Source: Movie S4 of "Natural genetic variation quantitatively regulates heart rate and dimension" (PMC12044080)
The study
The authors use inbred strains of medaka fish to look for genes that influence heart rate and heart form. They cross two strains, map candidate genes in the second generation, then edit candidates in embryos and examine the heart.

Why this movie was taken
It follows up three edited candidate genes, rrad, blzf1 and adprhl1. Live whole embryos are filmed in bright-field colour at 4 days post fertilization. Top row: control at far left, then F0 crispants (injected as zygotes with Cas9 and guide RNA, so mosaic) for rrad, blzf1 and adprhl1. Bottom row: F2 mutants (compound heterozygous) for the same genes in the same order; the space under the control is empty. Gene names are at lower left; the text at upper right of each panel is the authors' own annotation (A, atrium; V, ventricle; AV, atrioventricular). The heart is not marked. No fluorescent marker is stated to be shown. Each film lasts 10 s, played in real time; no clock or scale bar is printed.

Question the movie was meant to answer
What is the rhythm of the heartbeat, and how do atrial and ventricular beats relate, in each embryo?

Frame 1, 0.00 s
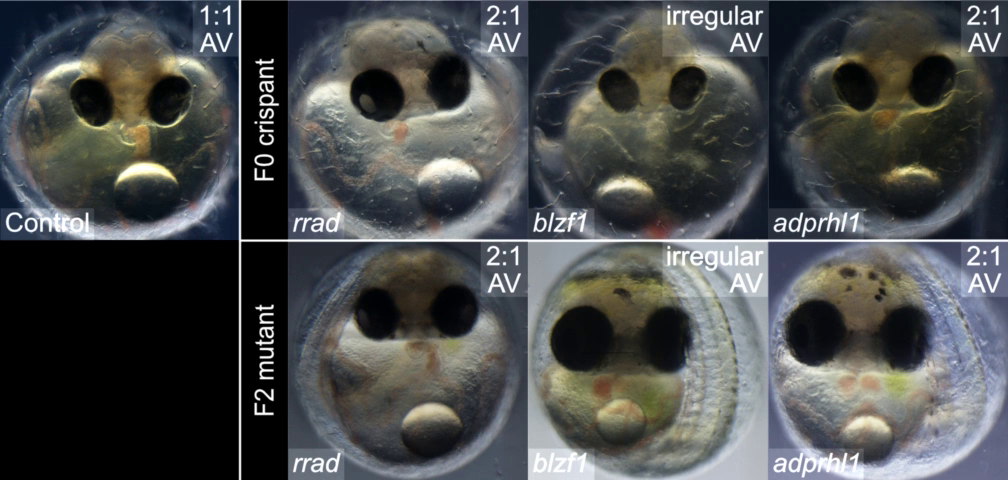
Each panel shows a living medaka embryo inside its chorion, head facing us, with pigmented eyes, a large yolk and its oil droplet. The heart lies beneath the head against the yolk, and haemoglobin in the circulating cells provides the natural contrast. Normally, pacemaker cells at the venous inflow trigger the atrium, the impulse slows in the atrioventricular canal, and the ventricle then contracts and ejects blood: one ventricular beat per atrial beat. The movie tests whether losing rrad, blzf1 or adprhl1 disturbs that coupling. In other vertebrates, Rrad restrains L-type calcium channels and Adprhl1 supports myofibril assembly, so conduction or contraction could fail by different routes.

A still frame cannot show rhythm; the 1:1, 2:1 and irregular labels are the authors' readings, to be checked against motion. In the control, blood fills a patch and streak along the midline below the head. The adprhl1 F2 mutant holds blood in two rounded compartments side by side, probably the two chambers. The blzf1 crispant shows little blood at the heart but a dense patch at the yolk's far edge, perhaps pooling from weak output, though heart phase and viewing angle could contribute. Its F2 counterpart has one compact blood-filled spot, so blood does reach the heart region there.

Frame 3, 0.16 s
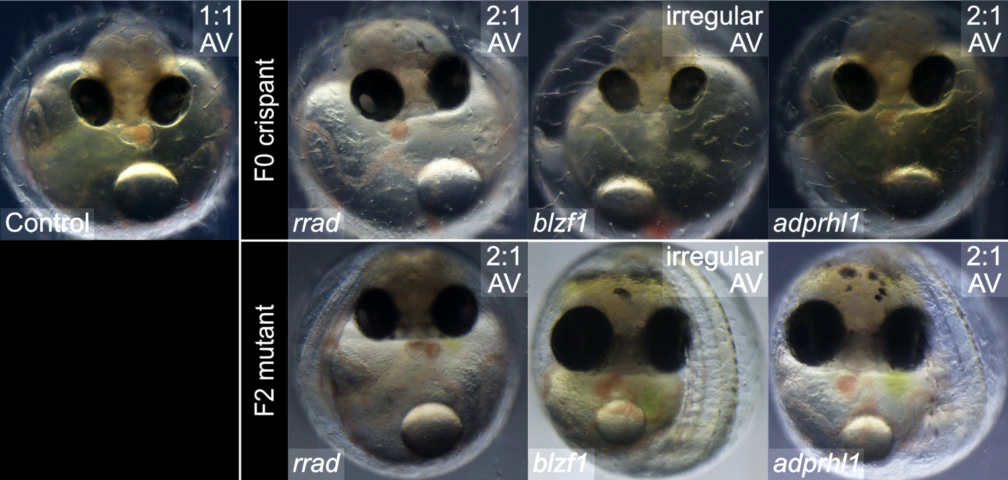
The control atrium contracts. The midline column of blood, probably the atrium stretched toward its venous inflow, draws up within 0.08 s into a compact mass at the atrioventricular junction and is still packed there at 0.16 s, its venous end emptied, while a little blood edges into the pale chamber beside it, probably the ventricle. The atrial myocardium is evidently squeezing its contents toward the atrioventricular canal; ventricular filling has only begun and ejection is still to come.

The adprhl1 F2 mutant also moves blood: its midline compartment empties by 0.08 s while the other, on the embryo's right, swells and stays full. If these are atrium and ventricle, the atrium has loaded the ventricle, and the test is whether the ventricle answers each such beat. The rrad F2 atrium draws its streak up into a compact ball beside the ventricle. In the blzf1 F2 mutant the full round spot starts to lose blood toward the midline, probably a ventricle beginning to eject. The adprhl1 crispant's patch fades slowly, and the rrad crispant's stays compact. The blzf1 crispant's heart holds little visible blood, but its wall draws up toward the head, so its muscle is moving; its distal pool persists. This fraction of a beat cannot establish any rhythm.

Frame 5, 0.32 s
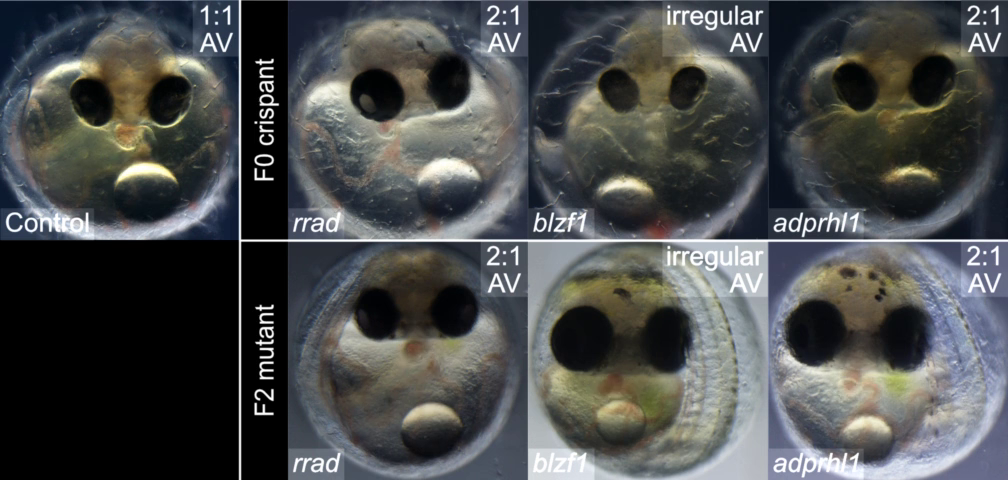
The control heart completes the transfer from atrium to ventricle and begins refilling its atrium. Blood shifts toward the embryo's right by 0.24 s and gathers in the rounded chamber there by 0.32 s, while a new blood column appears at the venous side, toward the oil droplet. Relaxing atrial muscle is probably drawing it in. The ventricle is now full and has not ejected.

In the adprhl1 F2 mutant, the full right-hand compartment becomes a blood-rimmed ring with a pale centre, blood appears in the passage toward the head, and the midline compartment starts to refill. This is probably the ventricle ejecting into its outflow tract after the atrial emptying seen earlier, so at least this impulse was conducted.

The rrad F2 mutant gathers blood into one main patch, probably ventricular filling. In the rrad crispant the compact atrial patch relaxes and a blood stream reappears across the yolk toward the heart, suggesting venous return, but only a small patch of blood reaches its ventricle. The blzf1 F2 ventricle empties toward the midline. The blzf1 crispant's atrium changes outline abruptly at 0.32 s, probably a contraction, although almost no blood shows in it. Rhythm remains undetermined.

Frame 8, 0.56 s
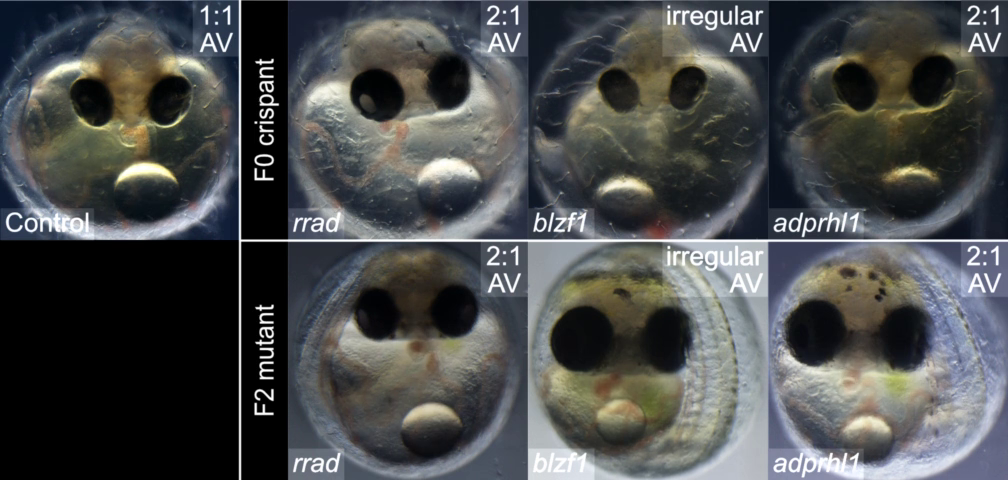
The control ventricle now ejects while its atrium refills. From 0.32 s the rounded chamber on the embryo's right loses blood, leaving mostly pale wall with residual blood near its upper edge and junction by 0.56 s, while the midline atrial column lengthens and widens from the venous side. Atrium and ventricle thus alternate, as expected when the impulse is delayed at the atrioventricular canal. The atrium is full again but has not contracted, so one beat lasts longer than this interval has shown.

The adprhl1 F2 ring becomes smaller and paler, supporting ventricular contraction there. Its atrium, refilled by 0.48 s, empties again by 0.56 s, about 0.46 s after its last contraction, yet the ventricle does not swell: a first candidate for an unanswered atrial beat. The rrad F2 ventricle fills to 0.40 s and then shrinks around a core of blood as its atrium refills. The blzf1 F2 heart already completes a cycle: the ventricle is empty at 0.40 s, the midline chamber empties by 0.48 s and the ventricle is full again. In the adprhl1 crispant the compact ventricular patch gives way to a midline patch, and in the rrad crispant the blood column broadens, both probably atrial filling. The blzf1 crispant's ventricular wall bulges outward by 0.40–0.48 s, just after its atrial contraction, so that heart beats too. Ratios need more beats.

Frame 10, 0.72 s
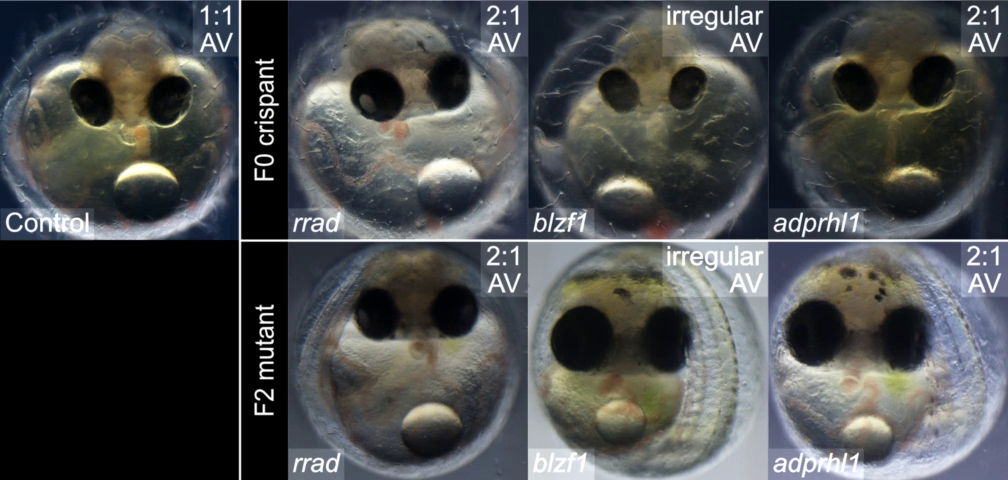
The rrad crispant's atrium contracts, and its rrad F2 counterpart finishes ventricular ejection. In the crispant, the long blood column persists to 0.64 s, then collapses by 0.72 s into a compact patch below the head, as expected if atrial muscle drives blood toward the atrioventricular canal. Whether the ventricle answers is the next test. In the rrad F2 mutant, the patch on the embryo's right pales into a rim around a small blood core while the midline streak lengthens and begins to draw up, probably ventricular emptying with the next atrial contraction starting.

The control atrium still holds its blood column at 0.72 s beside a pale, emptied ventricle, the phase it showed at 0.00 s, so one beat lasts roughly 0.7 s. In the adprhl1 crispant the midline atrial patch vanishes by 0.64 s, but the ventricle stays pale and blood instead shows as a streak toward the venous end. Its atrium probably contracted against a ventricle that was still in systole, sending some blood back. The adprhl1 F2 ring regains some blood at its midline side, slight filling after the atrial beat that did not distend it. The blzf1 crispant's ventricular wall settles slowly while its atrium refills. No coupling ratio can be read yet.

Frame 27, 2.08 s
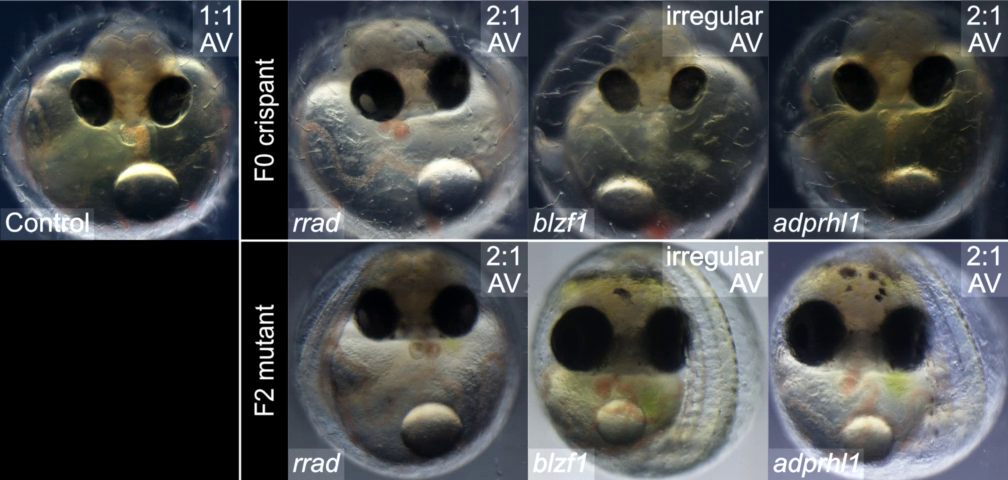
Four of the edited hearts now show atrial beats that their ventricles do not answer. The rrad crispant's atrium contracts at 0.72–0.80 s and loads the ventricle by 0.96 s. It contracts again at about 1.44–1.60 s, but the ventricle stays nearly empty, and a third contraction begins by 2.08 s. The rrad F2 atrium contracts at about 0.80, 1.44 and 2.08 s, and only the middle beat distends the ventricle (full at 1.52 s). The adprhl1 F2 atrium empties near 1.04, 1.52 and 2.00 s; the ventricle is full at 1.12 and 2.00 s but remains a small ring after the beat between. This alternation is a 2:1 pattern, and the atria keep firing on time, so the pacemaker is not what fails. The adprhl1 crispant's ventricle fills at 1.20 s and ejects, then stays pale through an atrial contraction near 1.84 s.

The control repeats its one-to-one sequence. Its atrial column is full through 1.52 s, shortens at 1.60 s and is empty by 1.68 s, when the ventricle is distended; the ventricle holds that blood to 1.84 s, then empties by 2.08 s as the atrium refills. That brief hold fits atrioventricular delay, and the beat lasts about 0.72 s.

The blzf1 F2 heart beats one-to-one every 0.4–0.5 s until about 1.5 s, but its ventricle, full at 1.84 s, has still not emptied at 2.08 s. In the blzf1 crispant, atrial contractions near 1.0 and 1.64 s each push the ventricular wall further out, and only then, near 2.0 s, does it draw back. Its blood pool does not move.

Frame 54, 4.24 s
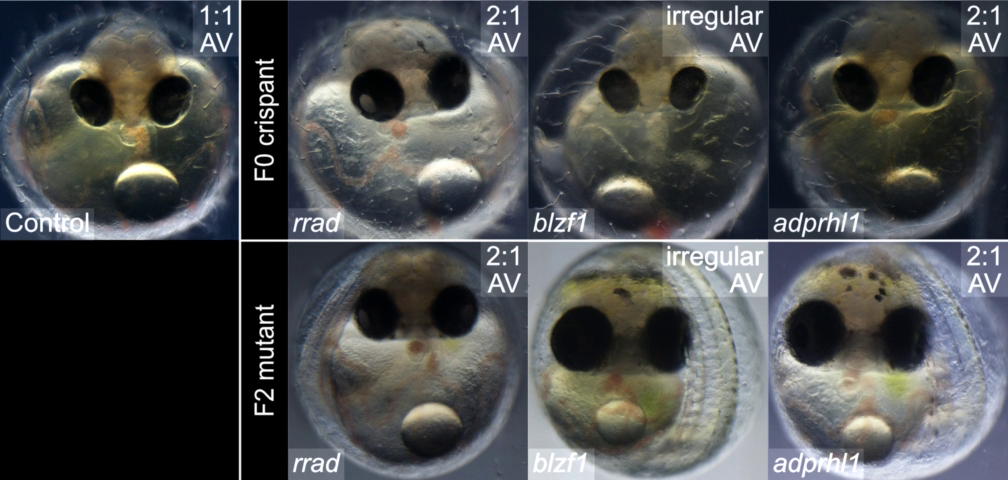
The edited hearts settle into different degrees of atrioventricular block while the control holds one-to-one. The rrad crispant's atrium contracts near 2.08, 2.80, 3.44 and 4.16 s, about every 0.68 s, and its ventricle fills only after the first and third (2.24 and 3.60 s). The rrad F2 ventricle fills at 2.80 and 4.00 s against an atrial beat every 0.6 s, and the adprhl1 F2 ventricle empties near 2.1, 3.0 and 3.9 s against an atrial beat every 0.46 s. All three conduct every second impulse, with steady atrial timing.

The blzf1 F2 heart behaves differently: its ventricle stays full from 1.84 to about 2.4 s while the atrium refills and empties on schedule, then resumes, and it skips again between about 3.2 and 3.7 s. Single dropped beats in an otherwise one-to-one rhythm fit intermittent conduction failure. The adprhl1 crispant's ventricle stays blood-filled through atrial contractions near 2.4 and 3.0 s, ejects near 3.2 s, stays pale through the next, and is full again by 4.16 s, so this cycle took three atrial beats. The blzf1 crispant's wall draws back near 4.0 s, about 2.0 s after the last time, spanning three atrial contractions.

The control shows a full atrium beside a pale ventricle at 2.08, 3.52 and 4.24 s, which fits a beat of about 0.72 s, or roughly 83 per minute. In the last cycle its atrium squeezes blood up to the junction by 3.76 s, the ventricle is full by 4.00 s, and it then empties as the atrium refills.

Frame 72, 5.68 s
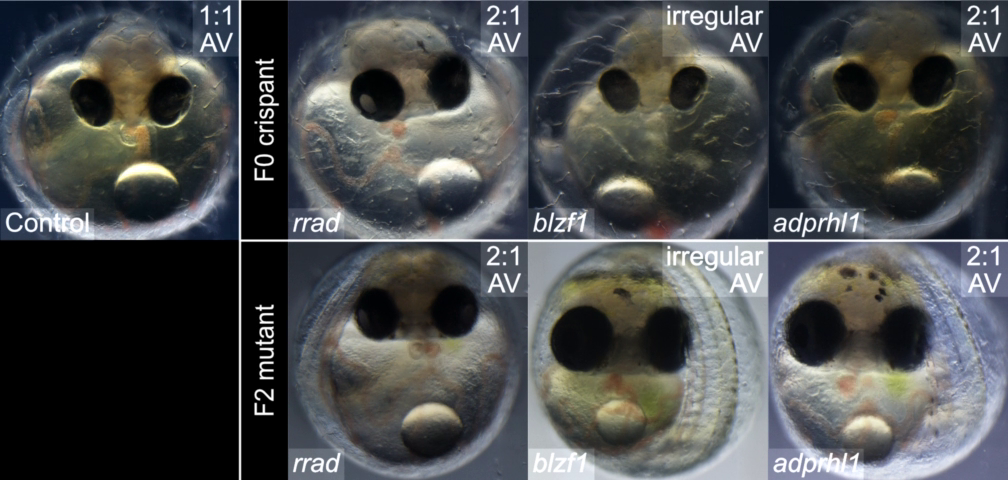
The control pacemaker keeps its timing and each impulse still reaches the ventricle. The atrial column is full at 4.24, 4.96 and 5.68 s, confirming a beat of about 0.72 s. In the latest cycle the atrium starts to shorten by 5.20 s, the ventricle is full by 5.44 s with the atrium already refilling, and it has emptied by 5.68 s.

The adprhl1 F2 ventricle is full at 4.72 and again at 5.68 s, while its atrium also contracts near 5.20 s without distending it, so the slow ventricle reflects block rather than a uniformly slow heart. The rrad F2 ventricle fills at 5.20 s after the atrial beat near 5.04 s, and the beats near 4.40 and 5.60 s go unanswered. The rrad crispant's ventricle fills at 5.04 s, between atrial beats near 4.16 and 5.52 s that it does not follow. Its long yolk vessel keeps moving blood cells, so half the ventricular beats still give enough output to supply the yolk.

The blzf1 F2 heart has recovered one-to-one conduction, its ventricle emptying every 0.4–0.5 s with no skip. The adprhl1 crispant's ventricle empties near 4.5 s, about 1.3 s after its last ejection and so after two atrial beats this time, and is full again by 5.36 s. The blzf1 crispant's wall draws back near 5.35 s, again after two atrial beats rather than three: its block varies from cycle to cycle. Its distal pool stays still.

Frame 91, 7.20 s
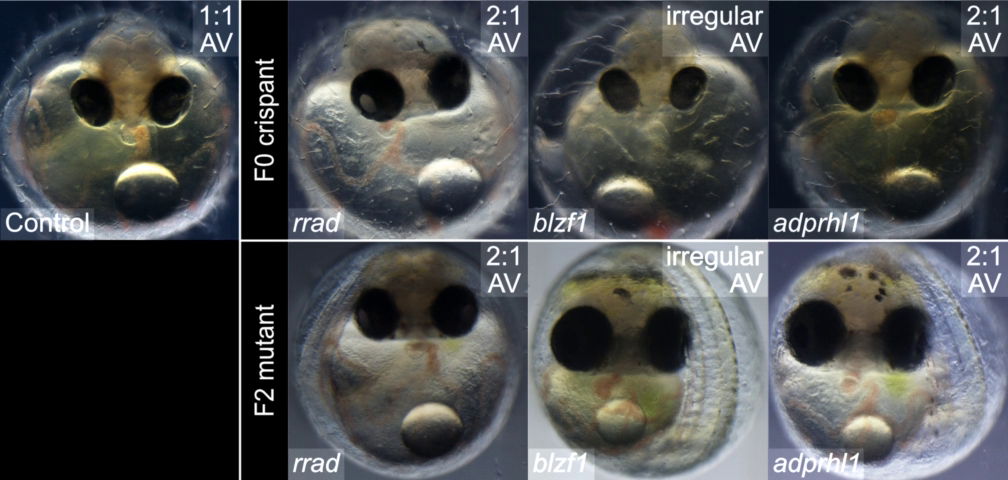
The control heart keeps its beat and its one-to-one coupling. Its atrium is full again at 7.20 s, about two 0.72 s beats after 5.68 s. In the latest cycle the atrium contracts quickly, pressing its blood up to the atrioventricular junction between 6.56 and 6.64 s. The ventricle is full by 6.80–6.88 s and pale by 7.12 s, so it empties as the relaxing atrium refills.

The 2:1 hearts repeat their alternation. The rrad crispant's atrium contracts near 6.16 s and fills the ventricle (6.32–6.40 s), then contracts near 6.88 s with the ventricle left nearly empty; by 7.20 s the atrium is a long blood column again. The rrad F2 ventricle fills once, at 6.40 s, and does not answer the atrial beat near 6.80 s. The adprhl1 F2 ventricle, full at 5.68 s, empties, fills again at 6.64 s and is a pale ring at 7.20 s, with extra atrial contractions near 6.16 and 7.04 s.

The blzf1 F2 heart stays one-to-one. The adprhl1 crispant's ventricle remains blood-filled across two atrial contractions, ejects near 6.3 s, about 1.8 s or three atrial beats after its last ejection, and is full again by 7.20 s. In the blzf1 crispant, atrial contractions near 6.24 and 6.92 s stretch the ventricular wall, which has not drawn back by 7.20 s. A twitch, probably of the tail tip, between about 5.6 and 6.4 s shows that this embryo's body muscle works despite its weak circulation.

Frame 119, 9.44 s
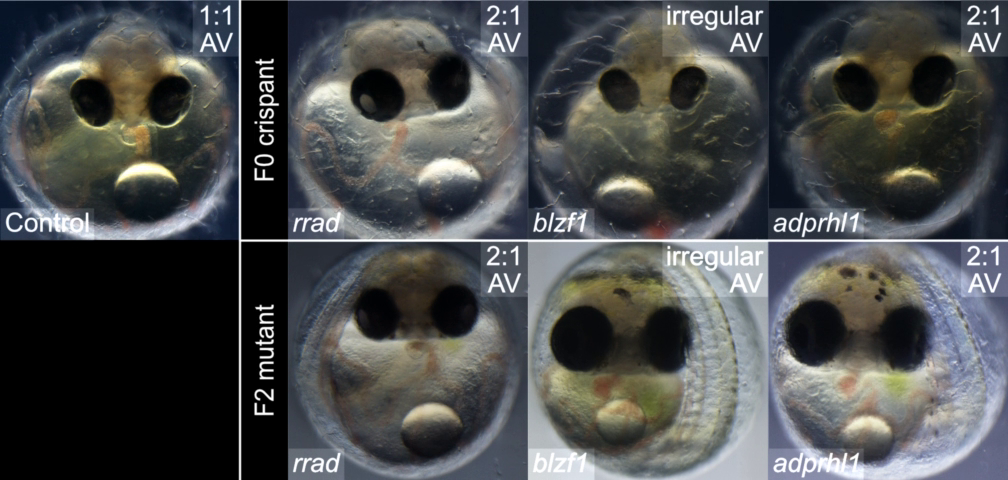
The control pacemaker and atrioventricular conduction stay regular. The atrium is full at 8.72 s, contracts by 8.88 s and has pushed its blood into the ventricle by 8.96 s. The ventricle then empties through 9.28 s as the atrium refills, and by 9.44 s the heart is back at its starting phase. Its beats have stayed about 0.73 s apart, roughly 83 per minute.

The 2:1 hearts also hold their ratio, which suggests a stable conduction limit rather than random failure. The rrad crispant's ventricle fills at 7.68 and 9.04 s, after atrial contractions near 7.52 and 8.88 s, and ignores the one near 8.24 s. The rrad F2 ventricle fills at 7.60 and 8.64 s against atrial beats near 7.44, 8.00, 8.56 and 9.12 s. The adprhl1 F2 ventricle is full at 7.52, 8.48 and 9.36 s, with an unanswered atrial contraction between each pair.

The blzf1 F2 heart drops another ventricular beat. After regular emptyings to about 8.6 s, its ventricle refills by 8.88 s and stays full while the atrium fills again at 9.20 s and empties into it; the distended ventricle starts to empty only by 9.44 s. The blzf1 crispant's wall draws back near 7.3 and 9.3 s, spanning three atrial beats. The adprhl1 crispant's ventricle ejects near 8.05 s and is blood-filled again from about 8.96 s, still unemptied at 9.44 s.

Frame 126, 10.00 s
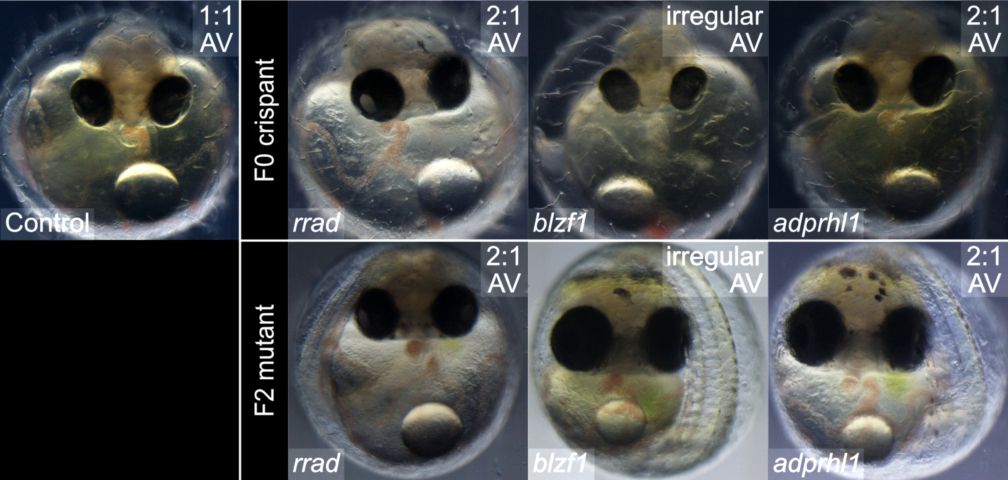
The control heart completes one more coupled beat. Its atrium stays full to 9.52 s, contracts by 9.60 s and has loaded the ventricle by 9.76 s; the ventricle holds that blood to 9.84 s, then empties to a pale chamber by 10.00 s as the atrium refills.

The rrad crispant's atrium collapses to a compact patch by 9.52 s, about 0.64 s after its previous contraction, but its ventricle takes only a small patch of blood and does not distend: this impulse was blocked. Across the film its atrium has contracted about every 0.67 s and its ventricle about every 1.35 s, so the pacemaker runs slightly faster than the control's and the defect lies downstream, at the atrioventricular canal or in ventricular excitability. The rrad F2 heart shows the conducted half of the same pattern, its atrium contracting near 9.68 s and its ventricle full by 9.84 s.

The adprhl1 F2 ventricle empties near 9.5 s and remains a pale ring to 10.00 s, although its atrium fills by 9.68 s and empties by 9.84 s, another unanswered beat. The blzf1 F2 ventricle, after its dropped beat, refills by 9.84 s and empties again at once, so one-to-one conduction is back. The adprhl1 crispant's ventricle ejects near 9.9 s, three atrial beats after its previous ejection. The blzf1 crispant's atrium contracts near 9.6 s and its ventricular wall moves out only slightly.

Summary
The medaka heart moves blood in series: venous blood fills the atrium, the atrium squeezes it through the atrioventricular canal, and after a short delay the ventricle ejects it. The control repeated this 14 times, about every 0.73 s (roughly 83 per minute), with one ventricular beat per atrial beat (for example 8.72–9.44 s).

In the edited embryos the atria kept a steady rhythm, as fast as the control's or faster, but their ventricles missed impulses. The rrad crispant (atrium about every 0.67 s), rrad F2 (0.60 s) and adprhl1 F2 (0.46 s) ventricles filled and ejected after every second atrial contraction. The adprhl1 crispant's atrium beat about every 0.60 s, and its ventricle ejected after two or three atrial beats. The blzf1 F2 heart beat every 0.44 s with single dropped ventricular beats. The blzf1 crispant's heart also beat, with wall movement but almost no visible blood, while a dense pool stayed still at the far edge of the yolk.

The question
The movie answers it for all seven embryos. Control: regular, 1:1. Rrad crispant: 2:1, with 7 ventricular fillings (0.96, 2.24, 3.60, 5.04, 6.32, 7.68, 9.04 s) and about twice as many atrial beats. Rrad F2: 2:1, ventricle about every 1.2 s. Adprhl1 F2: 2:1, ventricle every 0.93 s (full at 0.16, 1.12, 2.00 … 9.36 s). Blzf1 F2: irregular, mostly 1:1, with the ventricle held full through a missed beat near 2.2, 3.6 and 9.2 s. Blzf1 crispant: irregular; the wall drew back near 2.0, 4.0, 5.35, 7.3 and 9.3 s against an atrial beat every 0.66 s, mostly 3:1 with one 2:1 cycle. These match the authors' labels. The adprhl1 crispant is labelled 2:1, but its ejections near 1.6, 3.2, 4.5, 6.3, 8.05 and 9.9 s mix 2:1 with 3:1 and end in 3:1. At 0.08 s per frame, small changes in atrioventricular delay before a dropped beat cannot be judged.

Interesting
1. In the 2:1 hearts the unanswered atrial beat arrives when the ventricle has just emptied, and it adds little blood. A ventricle still contracted or refractory would explain this. In zebrafish, prolonged ventricular action potentials give the same every-other-beat pattern [PMC5090966], and human cardiomyocytes without RAD carry more L-type calcium current [PMC7642210], so rrad loss might lengthen the ventricular action potential. Slow conduction in the atrioventricular canal is an alternative. Confidence is high for 2:1, low for cause. Voltage mapping, or slowing the atrium to see whether 1:1 returns, would test it.

2. The adprhl1 F2 ventricle empties to a pale ring at each conducted beat. In Xenopus, Adprhl1 knockdown left small ventricles that could not beat although the calcium signal still crossed them [PMC7390403]. Here contraction survives and coupling fails, nearly the opposite. The alleles may be hypomorphic, or the requirement may differ in fish. Confidence is high for emptying, low for cause. Sarcomere staining with calcium imaging would separate these.

3. The blzf1 crispant's heart works, yet red cells sit in a distal pool. In another film of the study, a btbd1 crispant and a second blzf1 crispant with a beating heart show similar dark red patches, so the pool is not a sign of a silent heart; infrequent ventricular beats could favour stagnation. The F2 sibling, which mostly conducts 1:1, circulates blood well. Mosaic or off-target damage could add to the difference. Confidence is moderate. Blood-cell tracking against ventricular rate would test it.

4. The F2 embryos have faster atria (about 100–136 per minute) than the control and crispants (83–100), and a pigmented patch on the embryo's left beside the heart, perhaps bile pigment. Heart rate in medaka rises with age and temperature [PMC7005164], so they may be slightly older or warmer. A faster atrium also makes block easier to reveal. Stage-matched wild-type F2 siblings are needed. Confidence is low.

